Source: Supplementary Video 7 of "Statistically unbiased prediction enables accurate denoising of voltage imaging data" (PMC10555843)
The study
The authors present SUPPORT, a self-supervised neural network meant to remove random (Poisson–Gaussian) noise from microscopy recordings. It predicts each pixel from its neighbours in space and time, without clean reference images. They test it mainly on voltage imaging, and also on other kinds of data.

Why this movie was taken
It is a calcium imaging test case. Living zebrafish larvae, 3–4 days old, carry Tg(huc:GAL4);Tg(UAS:GCaMP7a) in the low-pigment Casper background, so neurons express the calcium sensor GCaMP7a (brighter when calcium rises). Larvae were paralysed with pancuronium bromide, embedded in agarose and imaged by point-scanning confocal microscopy (488 nm, 16x objective) at 1, 2 or 4 Hz; no stimulus is described. Images are greyscale. Labels read "Raw data" or "SUPPORT denoised", and name the region ("Multiple brain regions", "Optic tectum"); a red box on a fish drawing marks the imaged area. A clock in seconds is printed; whether it runs continuously between sections is not stated. No scale is visible in the two frames checked.

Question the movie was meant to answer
How do the structure and brightness changes of the labelled neurons compare between raw and processed recordings?

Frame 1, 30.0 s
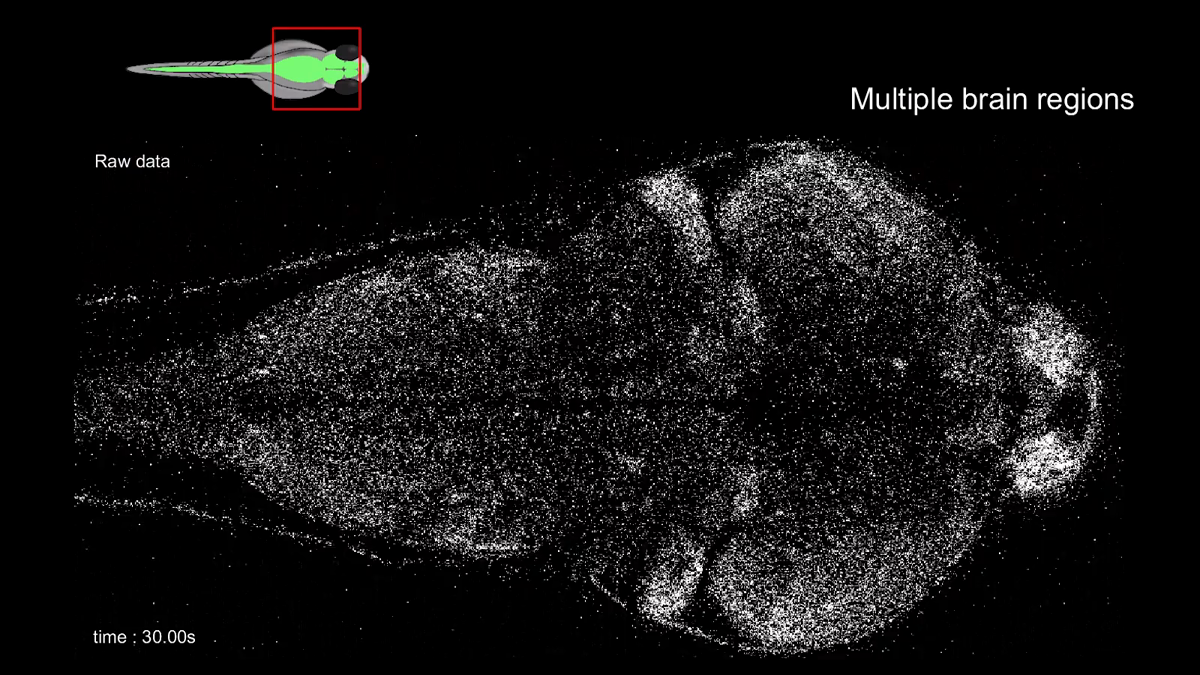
This is the brain of a living zebrafish larva seen from above, from the forebrain through the large paired optic tecta to the hindbrain, which tapers toward the spinal cord. Its neurons carry GCaMP7a. When a neuron fires, calcium enters through voltage-gated channels and binds the sensor's calmodulin domain, making it fluoresce more until pumps and exchangers clear the calcium. Sensor and clearance are slow relative to spikes, so a signal reports bursts or summed activity. Pancuronium blocks transmission to muscle, holding the fish still while brain circuits can keep firing spontaneously. The recording asks whether such activity, and the cells producing it, can be recovered from photon-poor images.

At this moment the brain shows its regional layout rather than identifiable firing. Paired forebrain clusters at the front, probably telencephalon or habenulae, are brightest. Two oblique bands behind the tecta, probably lateral cerebellum, are also bright, and the outer tectum and lateral hindbrain outshine the midline. These differences could reflect transgene expression, packing of cells and neurites, or focal depth as much as resting calcium. A small bright spot near the tectal midline may be a neuron or cell cluster, but scattered photon noise hides most single cells, and one frame cannot show whether its calcium is elevated.

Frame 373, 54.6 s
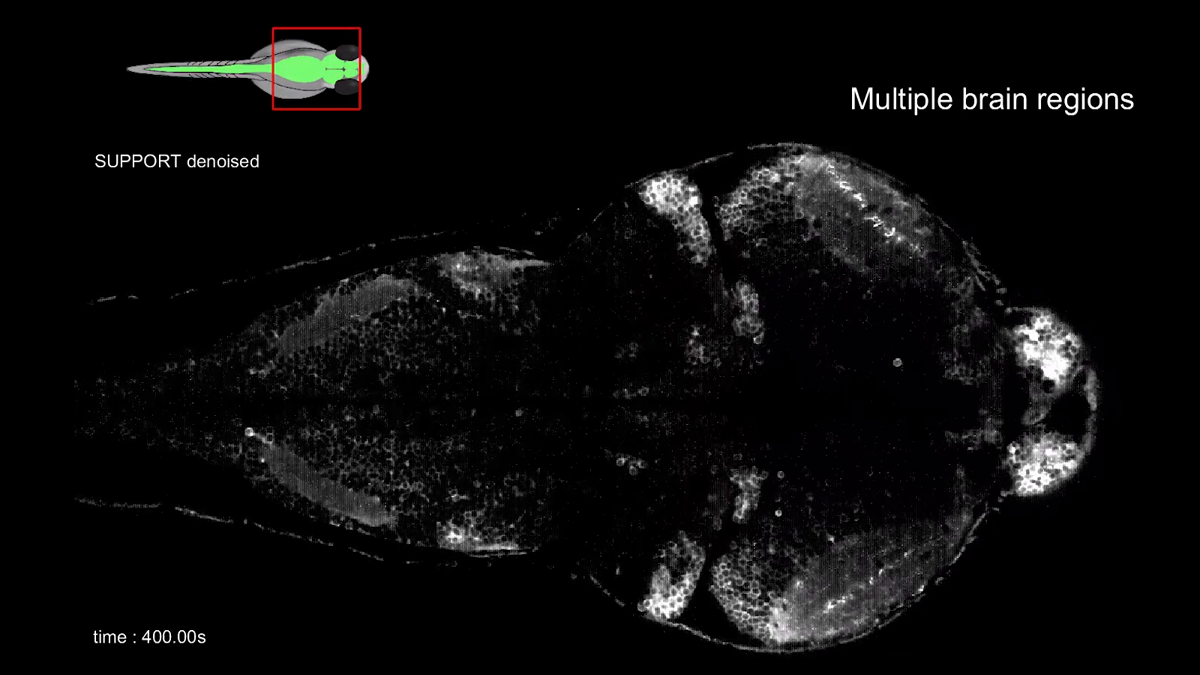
Small groups of hindbrain neurons show calcium rises that come and go, while most of the brain holds its baseline. Beside the midline, behind the cerebellar bands, clusters on one side are bright at clock times 85–90 s and again near 210 s, while their counterparts across the midline brighten at 170 and 340 s. Neighbouring clusters on the same side rise together, but the two sides do not. With no stimulus described, this is probably spontaneous bursting. It resembles the anterior hindbrain circuit whose two sides alternate, with a period near 20 s, to bias turning and gaze in other larval zebrafish work [PMC4841782, PMC5608914]; here the events are too sparse, and one side was shown raw from about 210 to 320 s, to establish a rhythm.

Farther back, a small caudal group near the midline flares at 225 and 240 s, each time for under 10 s. A posterior tectal cell rises more slowly, staying bright from about 325 to 350 s.

Denoising now resolves cell bodies as rings, because GCaMP7a largely stays out of the nucleus, and separates them from smoother neuropil. The spot near the tectal midline is a single cell, persistently bright, so it probably reflects expression or resting calcium rather than a burst.

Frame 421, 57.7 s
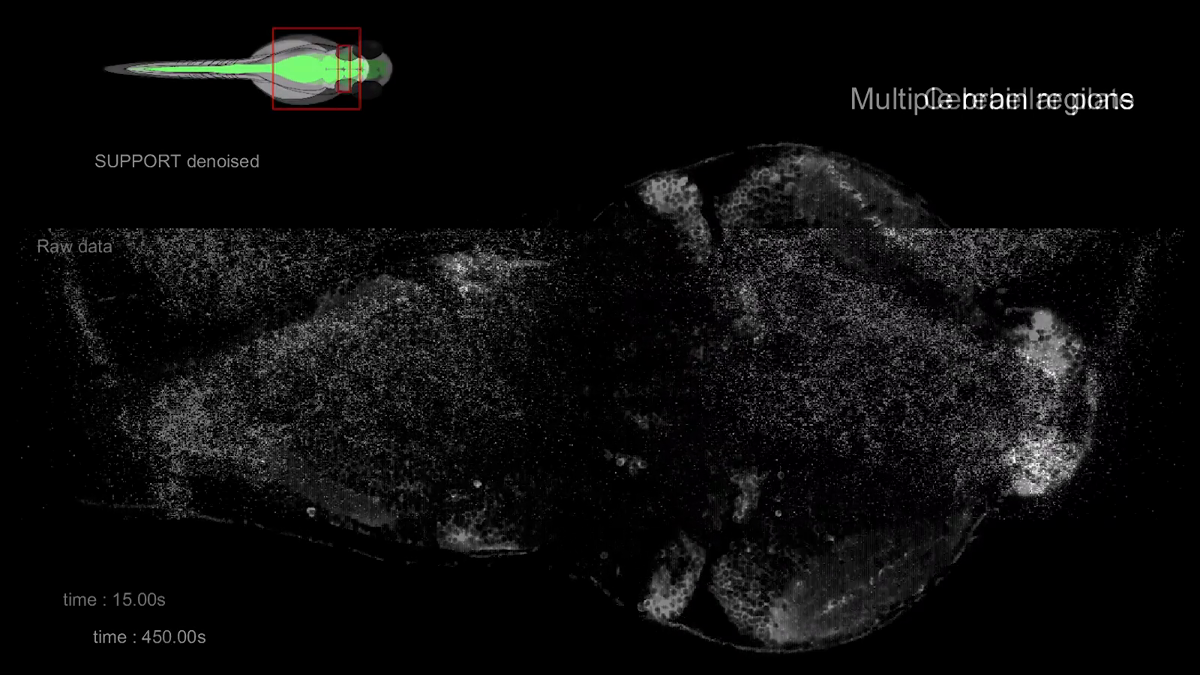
A hindbrain burst recruits cells in two places on the same side. At clock time 420 s the small caudal group near the midline, which had fired at 225 and 240 s, brightens together with part of the lateral hindbrain. By 425 s both have largely faded, while the forebrain clusters and lateral cerebellar bands barely change. Brightening together suggests shared input or direct coupling, perhaps during a fictive motor command that cannot reach the paralysed muscle. The coupling cannot be fixed, because that lateral area did not join the two earlier caudal bursts. The caudal cells fade within about 5 s, as expected when firing stops and calcium is cleared.

Other neurons act more independently: one hindbrain cell on the opposite side brightens at 410 s, weakens during the caudal burst and is bright again at 425–430 s. Two small tectal spots appear at 440 s. The single cell near the tectal midline stays steady, supporting expression or resting calcium as its cause.

The grain now spreading across the brain belongs to the next, raw cerebellar recording blending in, so it is not a brain-wide calcium rise.

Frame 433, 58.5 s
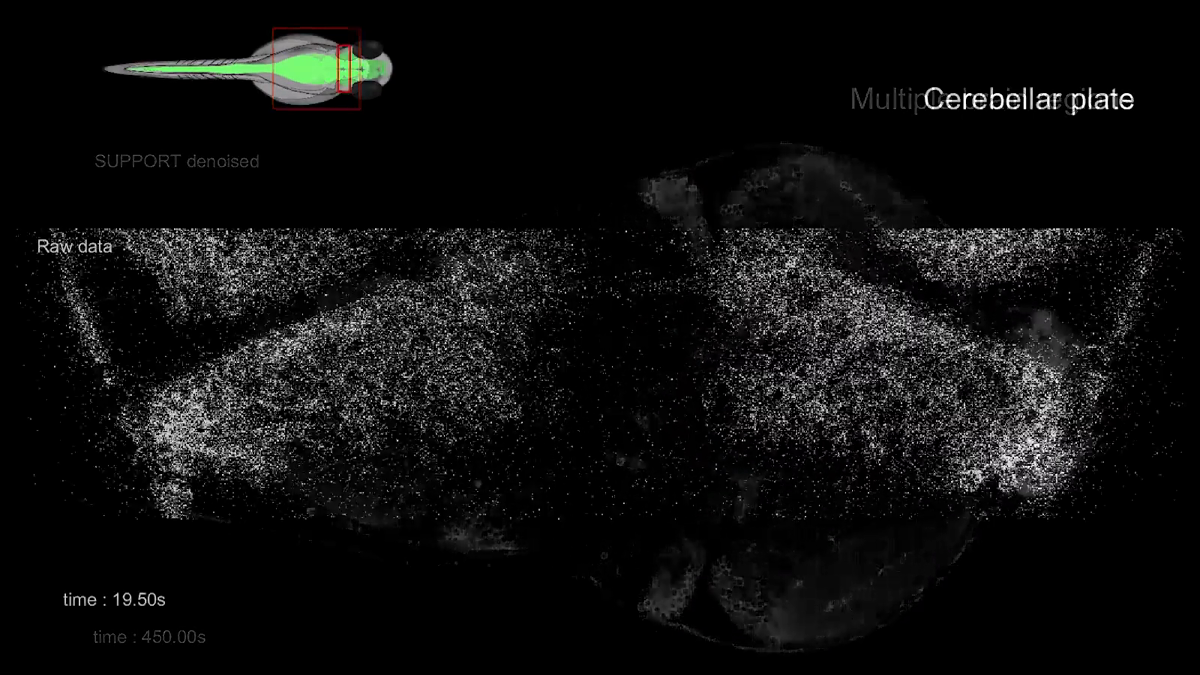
The view moves to the cerebellar plate, where neurons carry calcium sensor throughout two wings that flank a dim midline, but no burst can be identified yet. The marked area is a narrow strip across the brain, so the wings are probably the left and right cerebellar halves, now turned to lie across the picture. Signal beyond the dark gap probably comes from neighbouring tectum, and the gap itself from a tissue boundary with few labelled neurons.

Both wings are strongest at their outer tips, as the lateral cerebellar bands were earlier. HuC marks postmitotic neurons, so dense neurons or neuropil there, and less mature or sparser tissue medially, could explain this without extra firing; focal depth could too. At this age, other work finds young granule and Purkinje cells in the cerebellum, but this promoter cannot tell them apart.

The overall brightening from clock time 15 to 19.5 s is the cross-fade, not rising calcium. Small dark gaps in the wings may be sensor-poor nuclei, but photon noise leaves them uncertain.

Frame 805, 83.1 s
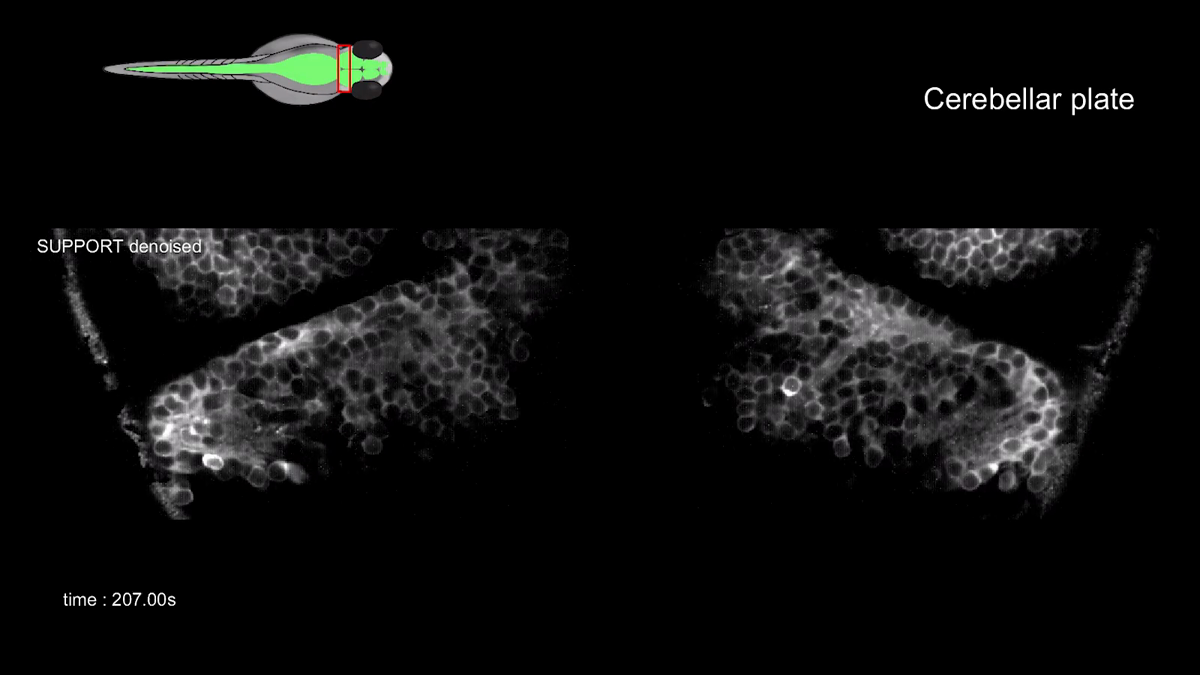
Individual cerebellar neurons show calcium rises while the plate around them holds its baseline. Two neurons at the posterior lateral edge of one wing burst together repeatedly: near clock times 42, 70, 81 and 123 s, and again from about 202 s, still bright at 207 s. In the opposite wing, a posterior lateral neuron flashes at 49.5, 142 and 189.5 s, each for less than about 5 s. The middle flash stands out in raw data, so processing did not create it. Near the medial end of that wing, three neighbouring neurons act separately: one is modest at 82 s, another bright at 174.5 s, and a third strong from about 184 to 207 s. Sparse spontaneous firing would explain this, with shared drive for the edge pair and separate inputs elsewhere. In other zebrafish work, Purkinje cells fire spontaneously by 4 days [PMC4271617], although cell type is unknown here.

Denoised cells appear as rings, so many of the earlier dark gaps were sensor-poor nuclei; larger voids may be unlabelled cells. Smooth neuropil runs between the cell layers and fills the lateral wing. The lateral tips combine strongly labelled cell bodies with neuropil and stay bright, favouring anatomy or expression over bursting. Densely packed cells across the gap support its identification as tectum.

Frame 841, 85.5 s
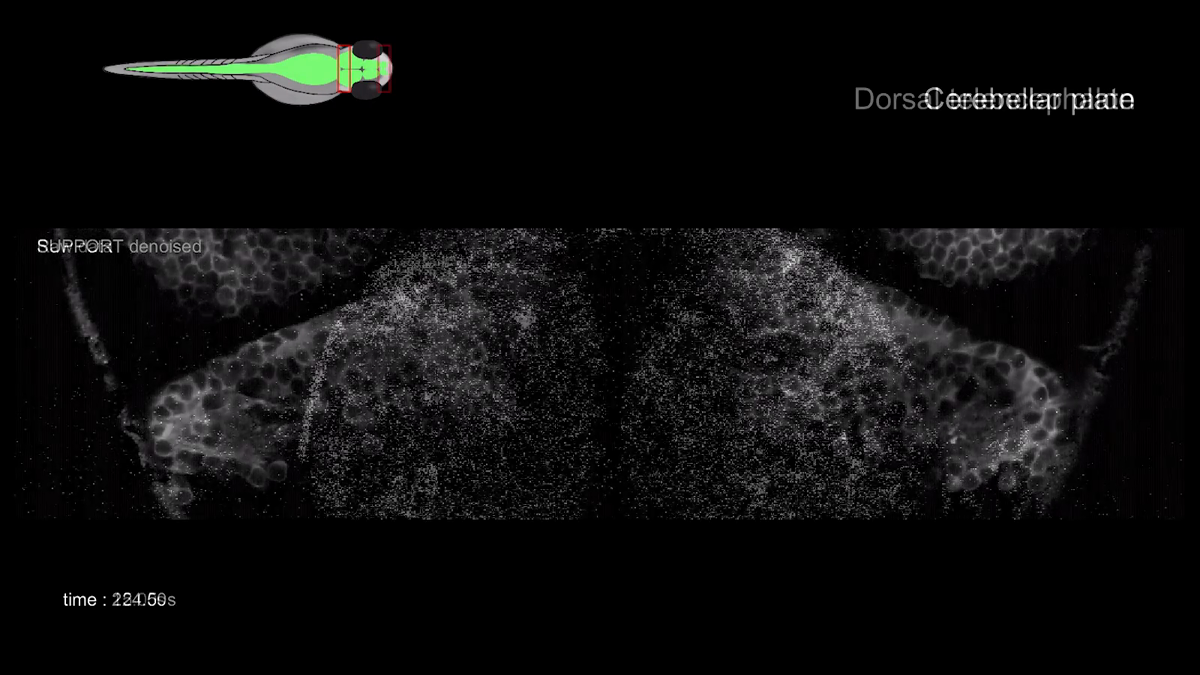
Several cerebellar neurons end their bursts and return to baseline within seconds. The two neurons at the posterior lateral edge of one wing stay bright through clock time 209.5 s, dim by 212 s and are near baseline by 214.5 s. The medial neuron in the opposite wing outlasts them, holding its signal to 214.5 s and falling to about half by 219.5 s. Firing has probably stopped or slowed, letting pumps and exchangers lower calcium; sensor unbinding adds to the lag.

Tiny spots in the lateral neuropil beside the edge neurons are bright at 209.5 and 212 s, then largely gone by 214.5 s. They are probably active dendrites or axon terminals, though whose is unclear. As the edge pair falls silent, a compact spot nearer the middle of the same wing flares at 214.5–217 s, and the opposite wing's posterior lateral neuron gives a weak flash at 212 s. The lateral tips hold their signal, so activity remains local.

The later wing-wide dimming and midline grain are a cross-fade to raw dorsal telencephalon, whose paired lobes flank a dark midline, not a shared calcium change.

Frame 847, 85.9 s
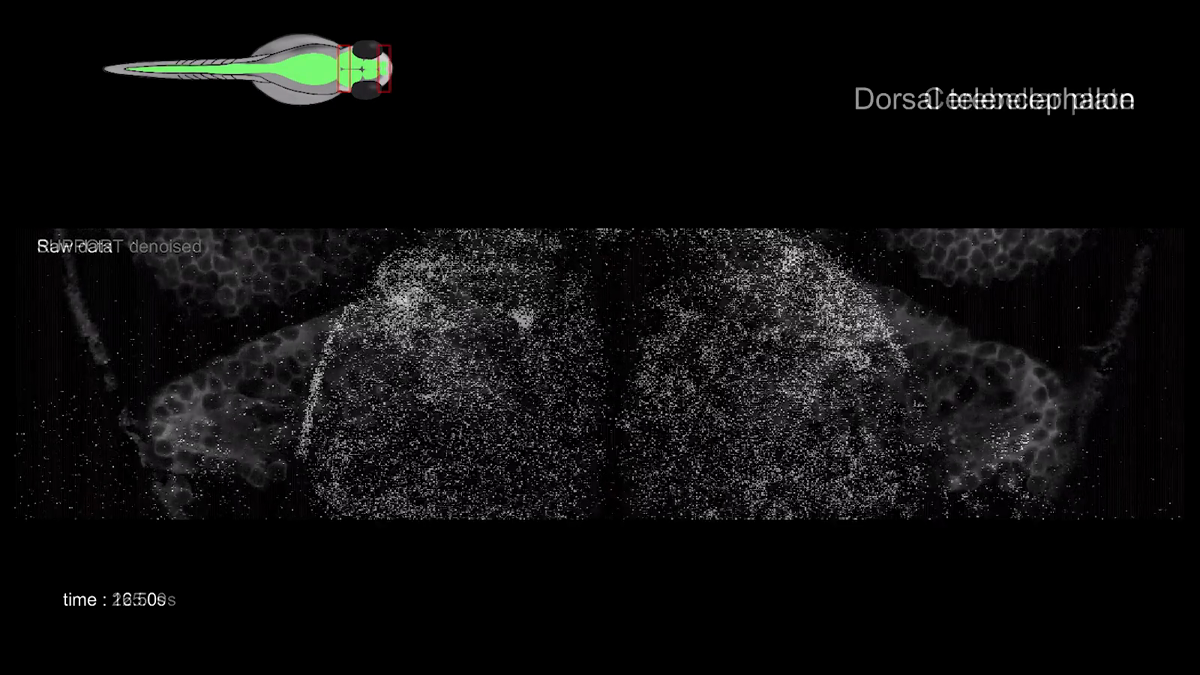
The dorsal telencephalon comes into view as two lobes of sensor-bearing neurons on either side of a dark midline, but no calcium burst can yet be read. The lobes gain signal while the cerebellar cell rings fade together, which is the cross-fade rather than activity starting in one region and stopping in the other.

Within the lobes, signal is strongest toward one end and along the outer shoulders. If anterior is still up, as in the cerebellar view, this may be olfactory bulb or rostral pallium, where dense neuropil or stronger expression could raise resting fluorescence. A compact spot near the midline of one lobe has no clear partner in the other. It could be an active neuron, a cell cluster or a strongly labelled cell, and only a later dimming would favour activity. The thin line along one lobe's lateral edge is probably a surface layer or fibre bundle. Photon noise hides individual cell bodies in both lobes.

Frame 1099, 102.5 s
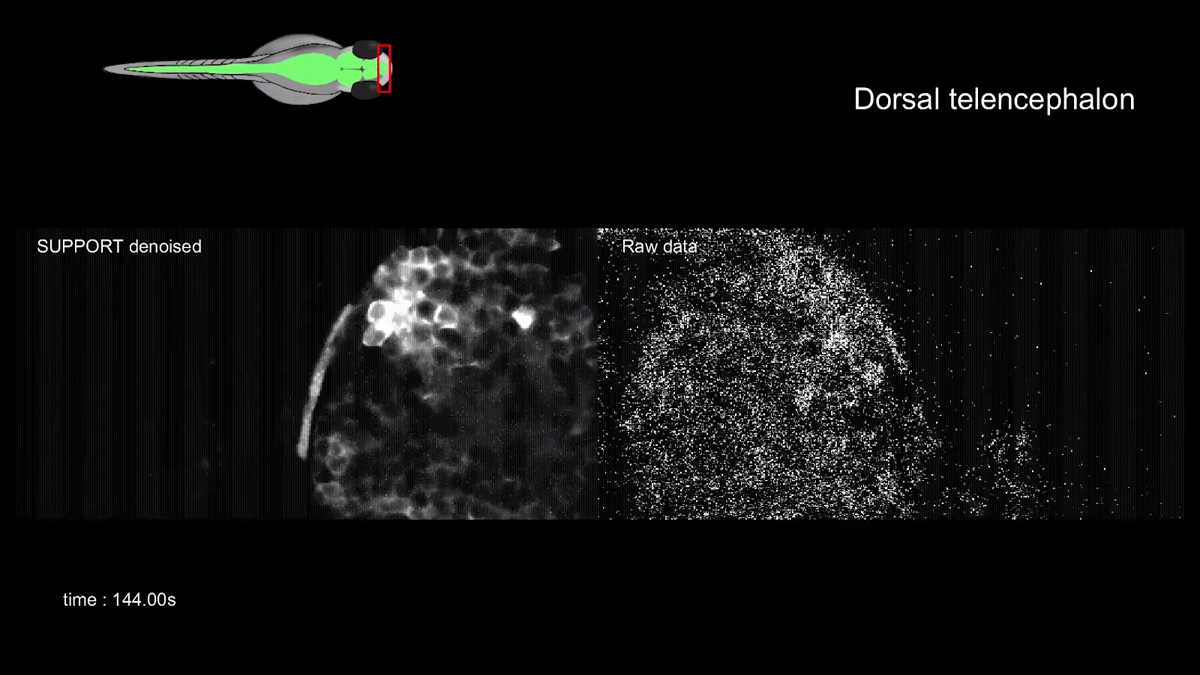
A group of neurons at the outer shoulder of one telencephalic lobe shows repeated calcium rises. The cell bodies and the smooth neuropil among them are weak at clock time 39 s, burst most strongly at 56.5 s, again at 86–92 s and 101.5 s, stay low near 120–140 s and burst strongly once more at 141.5–144 s, when more neighbouring rings join. Each burst lasts only a few seconds. Shared input or local excitation probably recruits the cells together, and calcium is cleared between bursts, whose spacing is irregular. If this is olfactory bulb, the bright core may be glomerular neuropil active without odour.

The opposite lobe takes part in some bursts: several shoulder neurons light at 56.5 s with the first group, and one stays bright to 64 s. Matching raw clumps appear at 144 s, though photon noise limits this. A shared input to both shoulders is therefore likely. A fine process deeper in the first lobe is bright at 89 s, during a group burst, but strongest at 121–127 s, when the group is quiet, so activity is not lobe-wide.

The spot near the midline and the lateral strand stay bright throughout, favouring strong expression or high resting calcium over bursting.

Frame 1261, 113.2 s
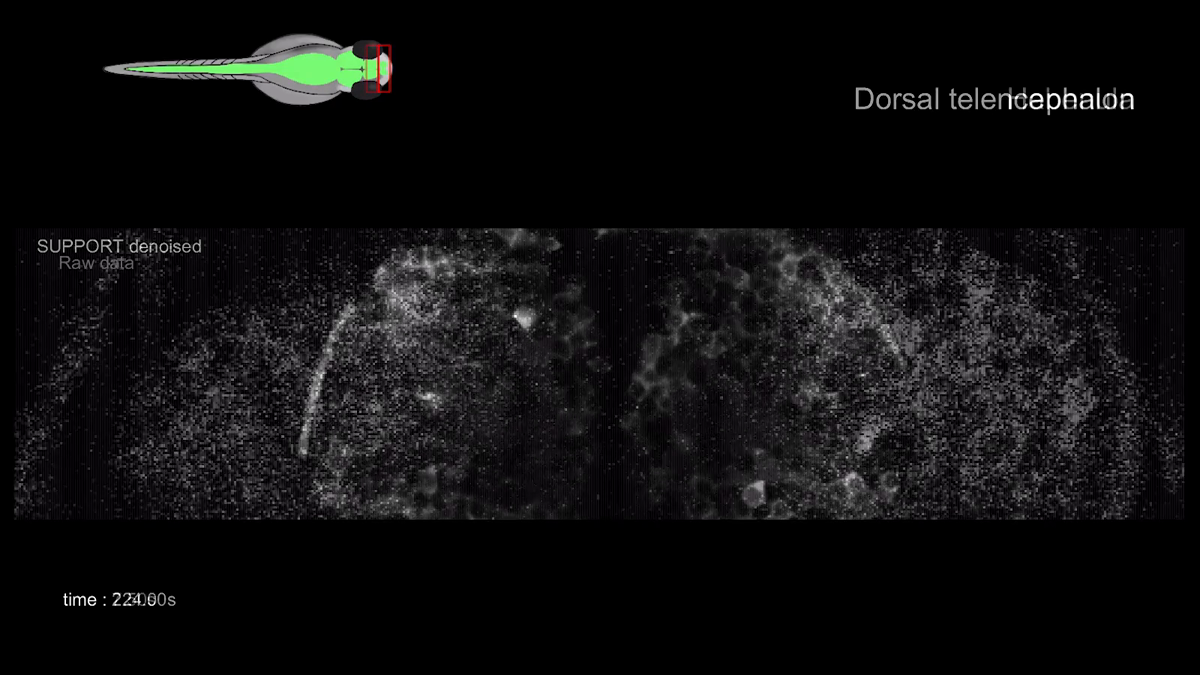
The shoulder group keeps bursting every 10–20 s, led by different neighbours each time. At clock time 156.5 s an anterior-lateral clump is strongest; by 161.5 s the deeper core is bright instead. The group is near baseline at 169 s, apart from one medial ring. A few lateral cells lead at 181 s, and at 194 s core and anterior clump fire together in a burst as strong as any earlier one. It is nearly over by 196.5 s, when a single edge spot remains, and a small anterior cluster follows at 206–209 s. Local excitation or shared input probably recruits different subsets in turn.

The opposite shoulder, now denoised, is often active at the same moments: its neurons are bright at 161.5 and 181 s, and one at 194 s. The two shoulders rise and fall together without measurable delay, more closely than either follows the rest of its lobe, which supports shared drive. Coupling is partial, because the opposite side also brightens alone at 199 s. A posterior-lateral neuron there has its own burst, rising by 169 s, peaking near 174 s and fading over the next 20 s.

The near-midline spot and lateral strand remain bright. The final grain is a cross-fade to a more posterior raw recording, so the fading lobes have not fallen silent.

